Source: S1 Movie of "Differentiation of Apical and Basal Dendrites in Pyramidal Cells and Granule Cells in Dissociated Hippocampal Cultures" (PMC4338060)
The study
The authors grow dissociated hippocampal neurons from newborn (P0) ICR mice and use immunostaining, dendrite tracing and long-term live imaging to compare how pyramidal cells and dentate granule cells develop their dendrites.

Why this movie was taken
It is part of the basic description of dendrite behaviour at different culture ages; this one starts at day 7 in vitro (DIV 7). No treatment is described beyond transfection with a plasmid for soluble GFP, which fills the transfected cell, including soma and processes. The display is inverted greyscale, so GFP signal appears dark. Two panels, labelled in the frames: a pyramidal cell (left) and a granule cell (right). Spinning-disc confocal at 37°C, 20× dry or 40× oil objective (which one is not stated for this movie). The printed clock runs from 0.0 to 99.5 hr over 200 frames, consistent with one frame per 30 min. No scale bar is visible in the frames supplied.

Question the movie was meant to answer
How do the dendrites of a pyramidal cell and a granule cell behave over about four days from DIV 7, and do the two cell types differ?

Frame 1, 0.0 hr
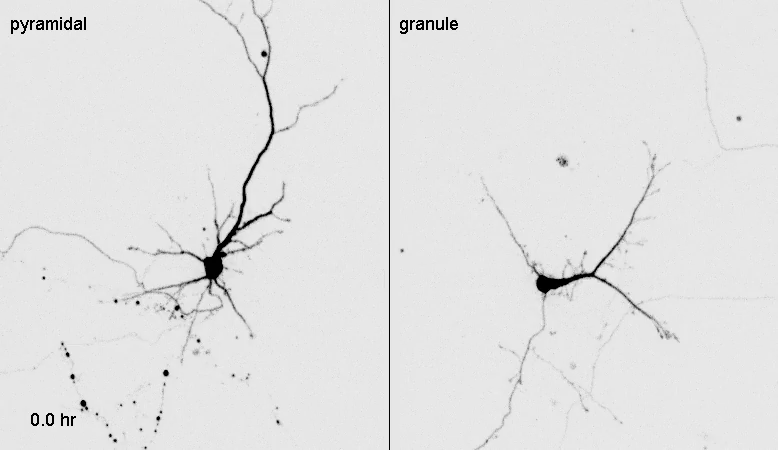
These two young hippocampal neurons have already broken symmetry and are still building their dendritic arbors, in a dish without the layered tissue that would normally orient them. In the intact hippocampus, a pyramidal cell carries one dominant apical dendrite and several shorter basal dendrites, whereas a mature granule cell keeps only an apical, cone-shaped arbor and sends its axon, the mossy fibre, from the opposite pole. Dendrites grow as microtubules and membrane cargo feed the shaft while actin-rich tips and filopodia extend and retract. The movie asks which branches are kept, lengthened or lost over four days.

At DIV 7 the pyramidal cell invests most heavily in one thick, branching apical-like dendrite, with many thin, short basal-like dendrites radiating from the rest of its soma. The granule cell has a small soma with one stout, forking primary dendrite, plus a thinner process beside it that may be a minor dendrite; the long, slender process leaving the soma below is probably its axon. Its shafts bristle with filopodia and its branch tips splay like growth cones, suggesting active exploration, though one frame cannot show movement. The beaded fragments below the pyramidal cell are probably remnants of degenerating neurites, perhaps from another transfected cell.

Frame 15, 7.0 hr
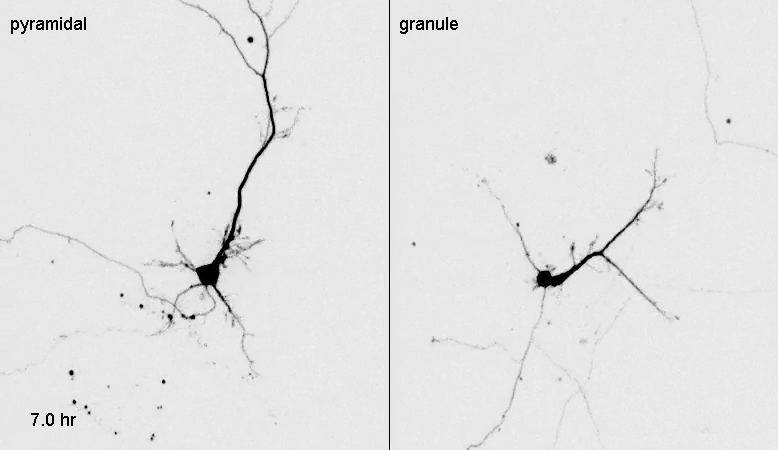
The pyramidal cell is pruning while it builds: over seven hours it keeps its apical trunk but withdraws many weaker branches. Several slender basal dendrites shorten or disappear, and the oblique branch near the apical base collapses within about 2.5 hours into short, constantly reshaped twigs. Farther out, a side branch of the trunk shrinks more gradually. The leftward basal dendrite first lengthens, then pulls back, whereas the lower-right one makes a net advance and sprouts filopodia. Loss is therefore selective, probably because microtubules stabilise only some branches. The looping process from the soma base persists and joins long, thin fibres, so it is probably the axon.

The granule cell keeps its forked dendrite, and its fork now lies slightly farther from the soma. The lower branch loses its splayed tip, suggesting a quieter growth cone, while a collateral of the putative axon extends markedly leftward. The beaded remnants near the pyramidal cell thin out, consistent with clearance.

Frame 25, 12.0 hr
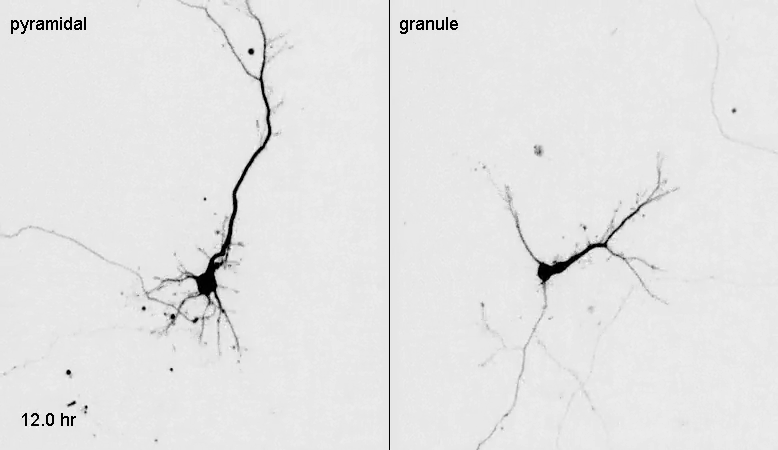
The two cells now remodel in opposite places. The pyramidal cell shifts from net basal loss to basal branch turnover: several short dendrites emerge from the underside of its soma and the leftward ones become sturdier, while the lower-right dendrite gives back its earlier advance. Twigs along the apical base and at the trunk's bend shrink, but the trunk stays thick, so it probably has a stable microtubule core that young twigs lack.

In the granule cell, the thin process beside the primary dendrite turns into a sturdier dendrite by regrowth from partway along it. From about 9.5 hours tufted tips leave the shaft and advance outward, the shaft behind them thickens, and the old distal thread fades. The tips gain only about one and a half soma widths in 2.5 hours. Actin waves in cultured hippocampal neurons travel 2-3 µm per minute [PMC5741660] and would cross that distance within a frame or so, so growing dendritic tips explain this better. The lower fork branch briefly lengthens, then shortens as a side branch emerges near the fork. The putative axon's leftward collateral loses its earlier gain, while a new offshoot advances upward from it with a swollen tip: exploration redirected.

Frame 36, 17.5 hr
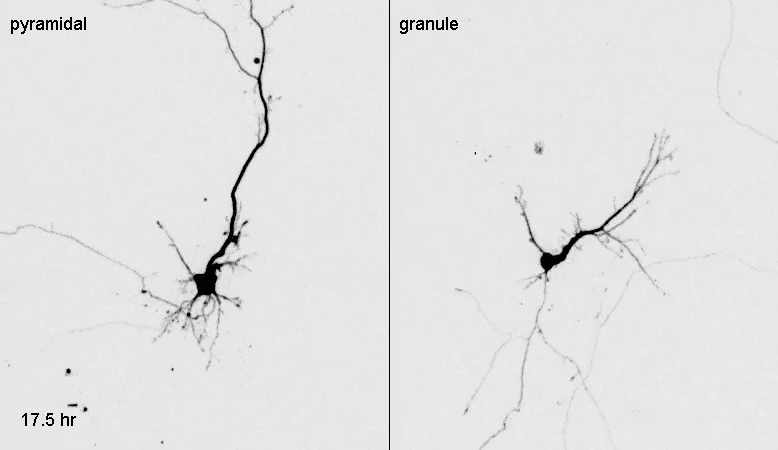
Both cells keep their main dendritic shafts while quickly exchanging the weaker branches, a trial-and-error search. In the pyramidal cell, even the leftward basal dendrites that had looked sturdier are lost, so brief thickening did not protect them. The lower-right dendrite shrinks further, while from about 15.5 hours a straight new dendrite shoots up and left from the soma. Such speed probably reflects actin-driven extension with little stable microtubule support yet. Twigs at the apical base regrow and one spot there thickens, but the trunk holds.

The granule cell's second dendrite keeps its shaft but shortens after about 15.5 hours and loses its splayed tip, so its earlier outgrowth did not secure lasting length. A side branch on the primary dendrite rises by 14 hours, then shrinks, while the upper fork branch thickens and its tip splits into parallel twigs. New twigs sprout beside the axon's origin. The axon's left collateral now extends two arms: one lengthens downward, and the other swings leftward, pulling back once before advancing again.

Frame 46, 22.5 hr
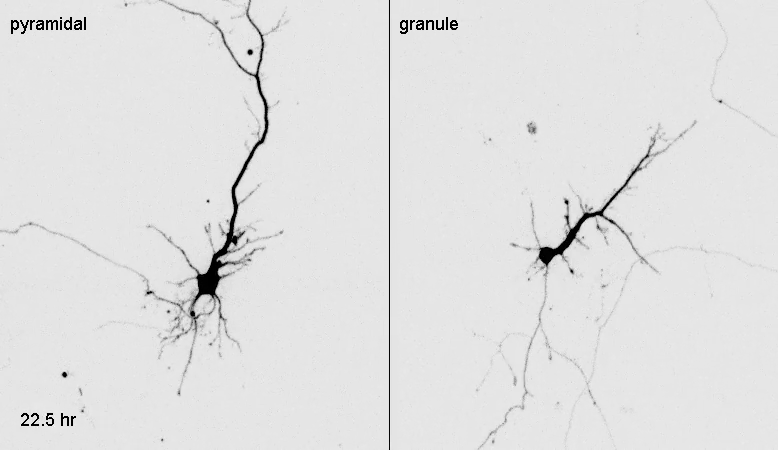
The granule cell is starting to dismantle its second dendrite while building up the primary one, a change from simply swapping twigs. The second dendrite first thins along its whole shaft, clearly by 20 to 21 hours, then shortens, leaving only a faint thread by 22.5 hours; it has probably lost microtubules and cytoplasm. In slice cultures, a newborn granule cell likewise thinned and withdrew one primary dendrite while the other expanded [PMC5335612]. Here the primary dendrite's upper fork branch thickens and sends one tip outward from about 21 hours. The parallel twigs at the lower fork resolve into a single sturdier branch, which later gives back a little length. New twigs still sprout from the soma and dendrite base, so pruning is not global. The axon's left collateral loses its leftward arm and shortens its downward one, while from about 22 hours a fresh offshoot with a swollen tip descends from it.

The pyramidal cell instead adds branches: oblique twigs fan out from its apical base from about 20 hours, a straight basal dendrite advances downward late in the interval, and the new up-left dendrite persists. Competition for shared growth material could explain the granule cell's shift, but GFP alone cannot test it.

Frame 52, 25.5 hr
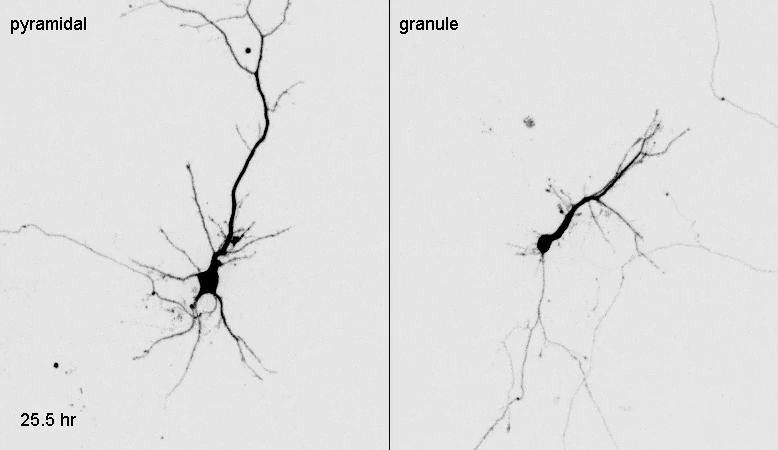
The pyramidal cell is now favouring a few longer basal dendrites over a crowd of short ones. Its lower-right dendrite thickens and extends forked tips, and others reach out to the left and lower left, while the tangle of twigs beneath the soma thins. The straight downward dendrite gains little and turns fainter, so this growth is selective. From about 23.5 hours a twig at the apical base shoots up and left, overtaking the neighbouring up-left dendrite, which shortens somewhat. A side branch at the trunk's bend regrows.

The granule cell continues to concentrate on its primary dendrite. From about 24 hours a new branch leaves the fork region and advances alongside the upper branch, nearly reaching its tip cluster by 25.5 hours. It probably uses the older shaft as a track, though contact is not resolved. The lower branch thins and its end splits, while most twigs around the soma shorten and the thread beside the primary dendrite disappears, extending the pruning suspected earlier.

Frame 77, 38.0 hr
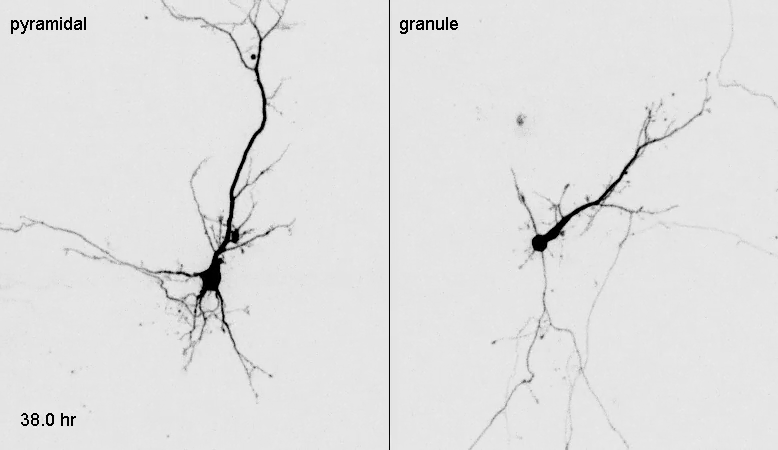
Both neurons are now turning growth into fewer, longer dendrites while still testing new sites. In the granule cell, the parallel branches of the primary dendrite resolve into one thick shaft between about 29.5 and 34 hours, and the main split now lies farther out. The companion may have withdrawn or lie flush against the shaft. One distal branch advances steadily into new territory, probably supplied by the consolidated shaft, while the lower branch thins. A minor process from the dendrite base lengthens by about 32 hours, then retreats, and a sturdier one rises from the soma itself by 38 hours. Earlier pruning therefore did not end the cell's ability to start dendrites.

The pyramidal cell thickens and greatly extends its left basal dendrite from about 29.5 hours, alongside the putative axon, possibly using it as a track. The lower-right dendrite peaks near 32 hours, then partly retracts, and the long up-left dendrite withdraws. The lower-left and downward dendrites become short, branched twigs, whereas an oblique branch lengthens from the lower trunk.

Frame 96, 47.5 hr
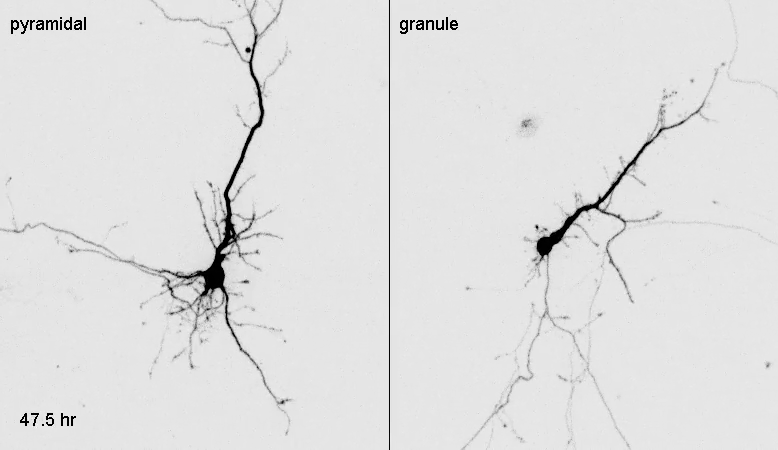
Each neuron now puts its growth into one advancing secondary dendrite while its other new branches fail. In the granule cell, the process that rose from the soma stays long until about 41 hours, then collapses to a stub by 43. The cell can still start such dendrites but does not keep them, a net shift toward its single primary dendrite. The primary dendrite's lower branch turns instead: a daughter first descends along a thin axon-like fibre, leaves it by about 43 hours, then thickens and keeps lengthening. The fibre may have guided its start, and microtubules probably filled in behind the tip. Farther out, the fork again moves away from the soma, perhaps as a parallel branch merges with or lies against the shaft, while its side twigs thin and bead.

The pyramidal cell's lower-right dendrite resumes growth, its forked end giving way to one long, sturdy shaft with a slender side branch. Its left dendrite mostly holds. Around the apical base, longer oblique branches shorten into a denser fan of twigs, so branch initiation continues even where elongation fails. The putative axon sprouts a fine collateral from about 40 hours, which lengthens to 43 and then pulls back: axon branches are being tested too.

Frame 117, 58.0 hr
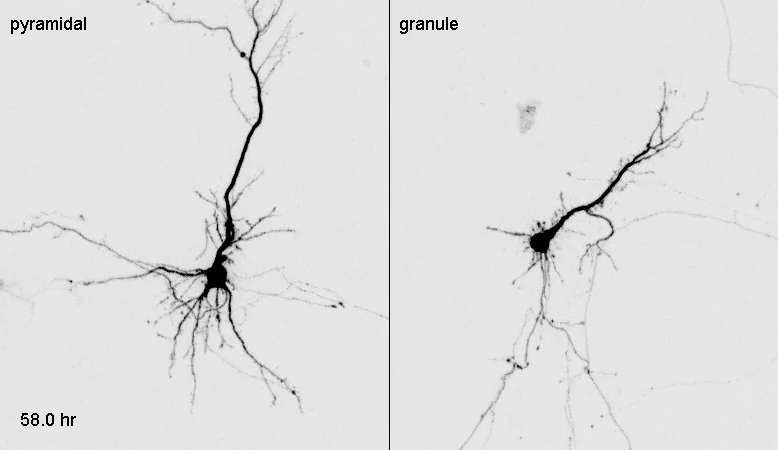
The pyramidal cell is entering a burst of basal outgrowth, while the granule cell fails to hold its advancing lower branch. The granule cell's descending daughter shortens from 49 hours, partly recovers around 53, then is reduced to a few twigs, though its curved parent shaft survives. Length gained along the fibre was evidently not enough to stabilise it. At the distal fork, the outermost branch thins and shortens, a parallel branch advances until about 56 hours before retreating, and the upward branch thickens. The soma sprouts many short twigs, and by 58 hours one stands out as a sturdier process opposite the primary dendrite.

In the pyramidal cell, several straight basal dendrites lengthen below the soma from about 52 hours. The left dendrite exchanges its outer half while keeping its thick base: the branch that ran alongside the putative axon thins and withdraws between about 50 and 57 hours, as a new branch from the same shaft, starting near 52, grows leftward away from the axon. A thick shaft can thus redirect its growth, and running along an axon secured neither cell's branch. The lower-right dendrite roughly holds its reach but ends in a fork. Very thin fibres race rightward past the soma, probably axon collaterals, though their origin is unclear.

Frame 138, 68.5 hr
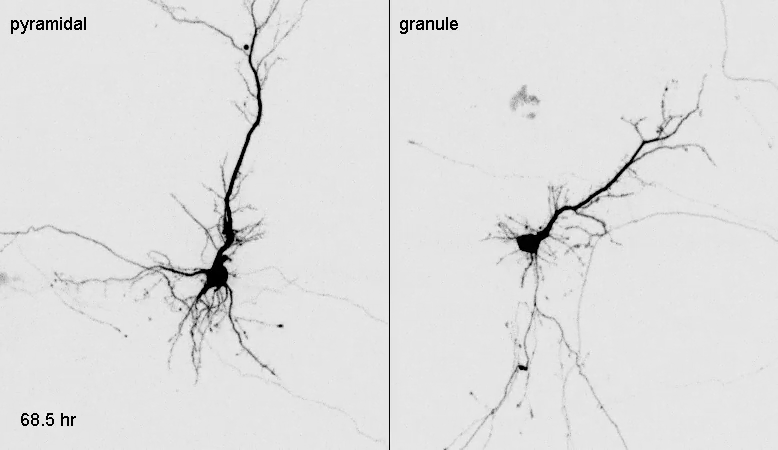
The granule cell builds up its distal primary arbor while its lower branch weakens. The curved parent shaft that had survived thins from about 60 hours; it briefly supports a longer daughter near 65 hours, but ends as slender twigs. The sturdier process opposite the primary dendrite collapses by 60 hours, leaving a crown of short twigs around the soma: initiation continues without commitment. By contrast, a distal daughter separates from the main shaft and lengthens from about 61.5 hours, and a new tuft appears at the fork late on. Fewer microtubules entering the losing shaft could explain its thinning, though GFP cannot show this. A thin fibre with a swollen tip advances steadily past the soma, probably an axon collateral.

The pyramidal cell gives back part of its basal burst: the longest dendrites below its soma lose roughly a quarter of their reach, but branching keeps much of the added length, so growth is redistributed rather than undone. The lower-right dendrite retreats while a much finer, probably axonal fibre grows beyond it. The redirected left dendrite keeps its reach, and from about 62 hours a fine collateral with a swollen tip descends from the putative axon beyond it. The apical trunk holds as its twigs turn over.

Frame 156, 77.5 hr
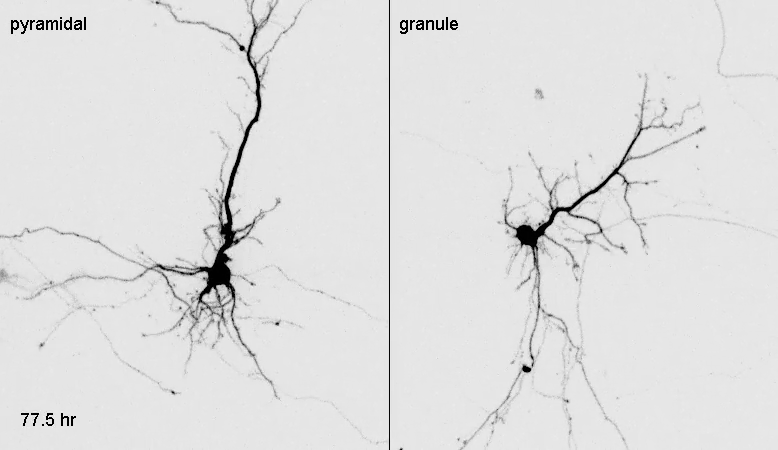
The granule cell swings back toward expansion, reviving growth at its soma and along its primary dendrite. A side twig midway along the shaft lengthens by 73 hours, then thickens and forks, becoming a substantial descending branch. The distal daughter splits and shortens, then extends one straight tip from about 76 hours. The outermost tuft thins while an upward tip grows from the fork, pulls back and grows again. The lower branch, reduced to slender twigs, thickens once more, so a weakened shaft can recover. From about 72 hours some crown twigs outgrow the rest, including one rising from the soma. The proximal putative axon also looks thicker late on, perhaps with more cytoplasm, though a dendrite growing along it would look similar.

The pyramidal cell's left dendrite extends well beyond its former reach, and the lower-right one regains length. Dendrites beneath the soma shorten slightly. A straight rightward process advances until about 71.5 hours, stalls, then withdraws steadily from about 73.5. The descending axon collateral also pauses and pulls back near 74 to 75.5 hours before advancing again. The apical trunk holds as one oblique branch lengthens. Established shafts probably regrow readily because they keep microtubules.

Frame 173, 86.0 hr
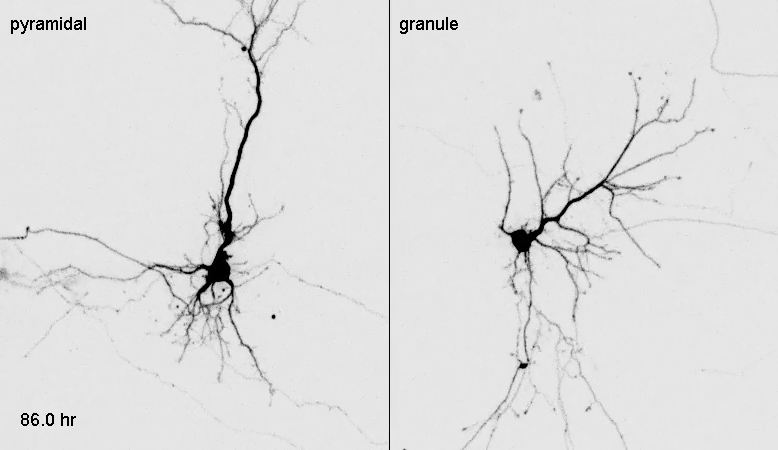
The granule cell now builds long dendrites from around its soma, regaining a multipolar form while keeping its dominant primary dendrite. Two crown twigs, one from the soma and one from the primary dendrite's base, lengthen almost steadily and thicken rather than collapsing. Such sustained gain probably means that microtubules follow their tips, but earlier ones failed. A third process leaves the primary dendrite's base and descends along a thin axon-like fibre, peaks near 82 hours, then thins and sprouts side twigs; again a fibre may guide growth without securing it. The midshaft branch straightens and extends by about 80.5 hours and mostly holds, while short parallel branches fan out at its base. The putative axon separates into slender strands near the soma, so its earlier thickening was probably partly a neighbouring process lying against it.

The pyramidal cell changes less: its trunk and main left and lower-right dendrites hold. Thin twigs rise alongside the trunk, and one of its lower-left branches lengthens to about 80 hours, then fades. A fine fibre with a swollen tip, probably an axon collateral, advances steadily below, a persistence that the dendrite tips rarely match.

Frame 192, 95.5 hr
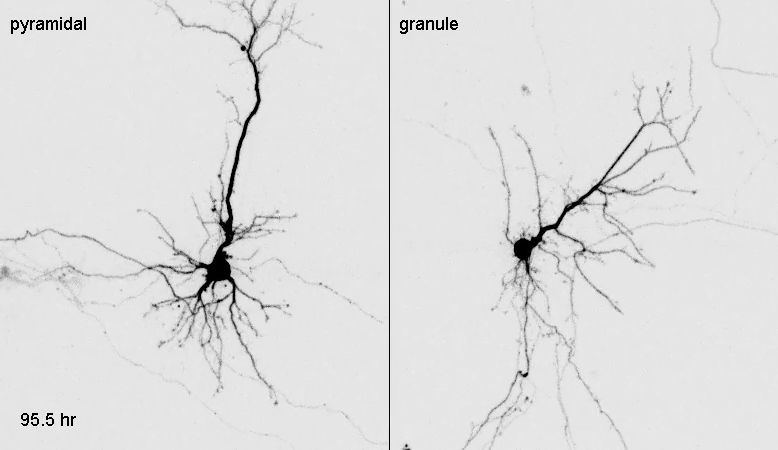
The pyramidal cell enters another round of basal outgrowth, this time around most of its soma, while its trunk and its left and lower-right dendrites hold. One dendrite grows up and left from about 87 hours and keeps lengthening, gaining a neighbour by 93.5. From about 89 hours a dendrite extends rightward below the soma and its tip later forks, and from about 91 the dendrites beneath the soma reach farther; oblique branches at the apical base also reach rightward. Twigs beside the trunk shorten, so growth favours the cell body end, though the earlier burst gave back its longest reach.

The granule cell keeps its two long soma-region dendrites near full length, supporting microtubule backing, but by 95.5 hours they look thinner and beaded, so their survival is uncertain. The midshaft descending branch dips slightly near 89 to 90 hours, re-extends by 93.5 and adds a parallel daughter by 94.5, so it is holding its ground. Meanwhile the lower branch trades its fan of twigs for a longer daughter, and a neighbouring branch beneath it advances steadily. From about 92.5 hours a new tip grows back downward from the distal arbor. Twigs below the soma lengthen too: even at this age, neither arbor is settled.

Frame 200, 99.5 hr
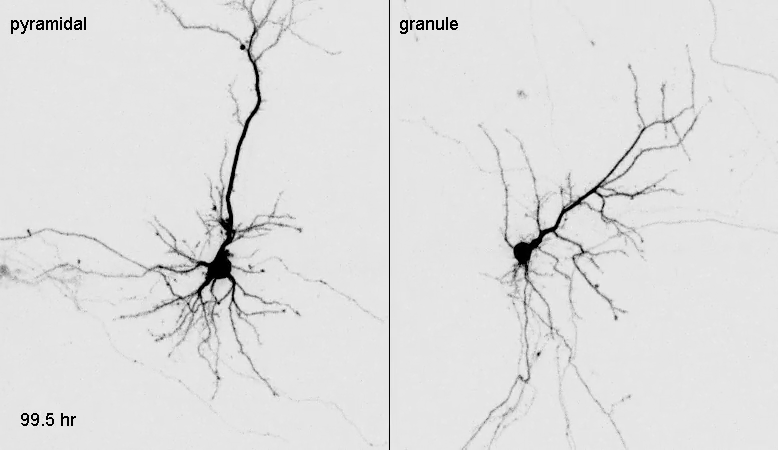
Both neurons end the movie still remodelling their tips while keeping one dominant dendrite. In the granule cell, an upright distal tip loses its small fork and lengthens from about 97.5 hours, and an outer lateral tip advances a little, while the neighbouring upright tip ends no longer than it began and the downward-growing tip pulls back. The midshaft branches shorten and thin. The lower branch's daughter splays its tip near 97 to 97.5 hours, then ends little longer than it began. Below the soma, a dendrite reaches the putative axon's collateral by 97 hours and thickens, a new candidate for survival. The two long soma-region dendrites survive, though still thin.

In the pyramidal cell, basal growth becomes more selective: a lower-left dendrite makes a clear gain while the up-left one shortens, and oblique branches at the apical base fork. The trunk holds, probably favoured by stable microtubules and polarised membrane supply. Over these four days both cells keep a principal dendrite and repeatedly test minor ones, but the granule cell turns over faster: in a typical 12 hours it loses about 28% of the neurite length near its soma, against about 16% in the pyramidal cell.

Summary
Each neuron keeps one principal dendrite while repeatedly extending, testing and withdrawing weaker ones. Neurite length near the soma still grows, nearly doubling in the pyramidal cell and rising about 2.6-fold in the granule cell. Microtubules probably stabilise the survivors, but soluble GFP shows only shape.

The pyramidal cell keeps its thick apical trunk from 0 to 99.5 hr. It prunes its basal dendrites to mostly short twigs by 17.5 hr, then builds long left and lower-right dendrites by 47.5 hr. The left one swaps its outer branch for a new one between about 50 and 58 hr. A basal burst begins near 52 hr; by 69 hr its longest dendrites lose about a quarter of their reach, but much of the added length stays. Another round, from about 87 to 91 hr, leaves a fuller basal arbor.

The granule cell starts with a forked primary dendrite and a thinner second one, which regrows from partway along, then thins and is lost between about 20 and 25.5 hr. The primary shaft then thickens and its main split moves outward, giving a nearly unipolar cell at 47.5 hr. Its lower branch fails and revives several times. From about 72 hr, dendrites regrow from the soma region, and two long ones persist to 99.5 hr.

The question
The movie answers the question partly. Both cells combine a lasting principal dendrite with turnover of minor ones, and neither principal dendrite is replaced (0, 47.5 and 99.5 hr).

They differ in pace and in how the arbor is reorganised. Near the soma, the granule cell loses about 28% and gains about 33% of its neurite length in a typical 12 hr, the pyramidal cell about 16% and 20%; proximal axon is included in both. The pyramidal trunk changes little while its basal dendrites turn over. The granule cell remodels its principal dendrite's branching, loses almost all other long dendrites (17.5 to 47.5 hr), then regrows some (77.5 to 99.5 hr). In the companion DIV 13 movie a similar measure gives only 3 to 8% in both cells, so this restlessness looks like a feature of young neurons. Newborn granule cells in slice culture likewise grow, retract and then settle [PMC5335612].

With one cell of each type, this cannot separate cell type from individual variation. The distal pyramidal arbor leaves the field, and some fine processes cannot be assigned as axon or dendrite.

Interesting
1. The granule cell's main split moves outward as parallel branches resolve into one shaft (about 24 to 34 hr, and again by 47.5 hr), while the lower branch marks the original fork near the soma. Branches may zip together, or one may withdraw; I am sure of the shift, not the mechanism. Faster, high-resolution imaging with membrane and microtubule markers would distinguish these.

2. Some dendrites advance along axon-like fibres: the pyramidal left dendrite from about 29.5 hr, a granule daughter before 43 hr and another granule process near 78 to 82 hr. All three later withdrew or thinned, so fibres may guide dendrites without securing them. Confidence is low to moderate, because contact is unresolved. Two-colour labelling, patterned axon tracks and adhesion blockade could test it.

3. Thickening or lengthening does not guarantee survival: the granule second dendrite and several basal dendrites advanced, then vanished. Later microtubule entry or shared supplies may decide. I am confident of the losses, less so of the cause. Imaging EB3 and membrane cargo, or cutting one dendrite by laser and watching whether its siblings grow, would test this.

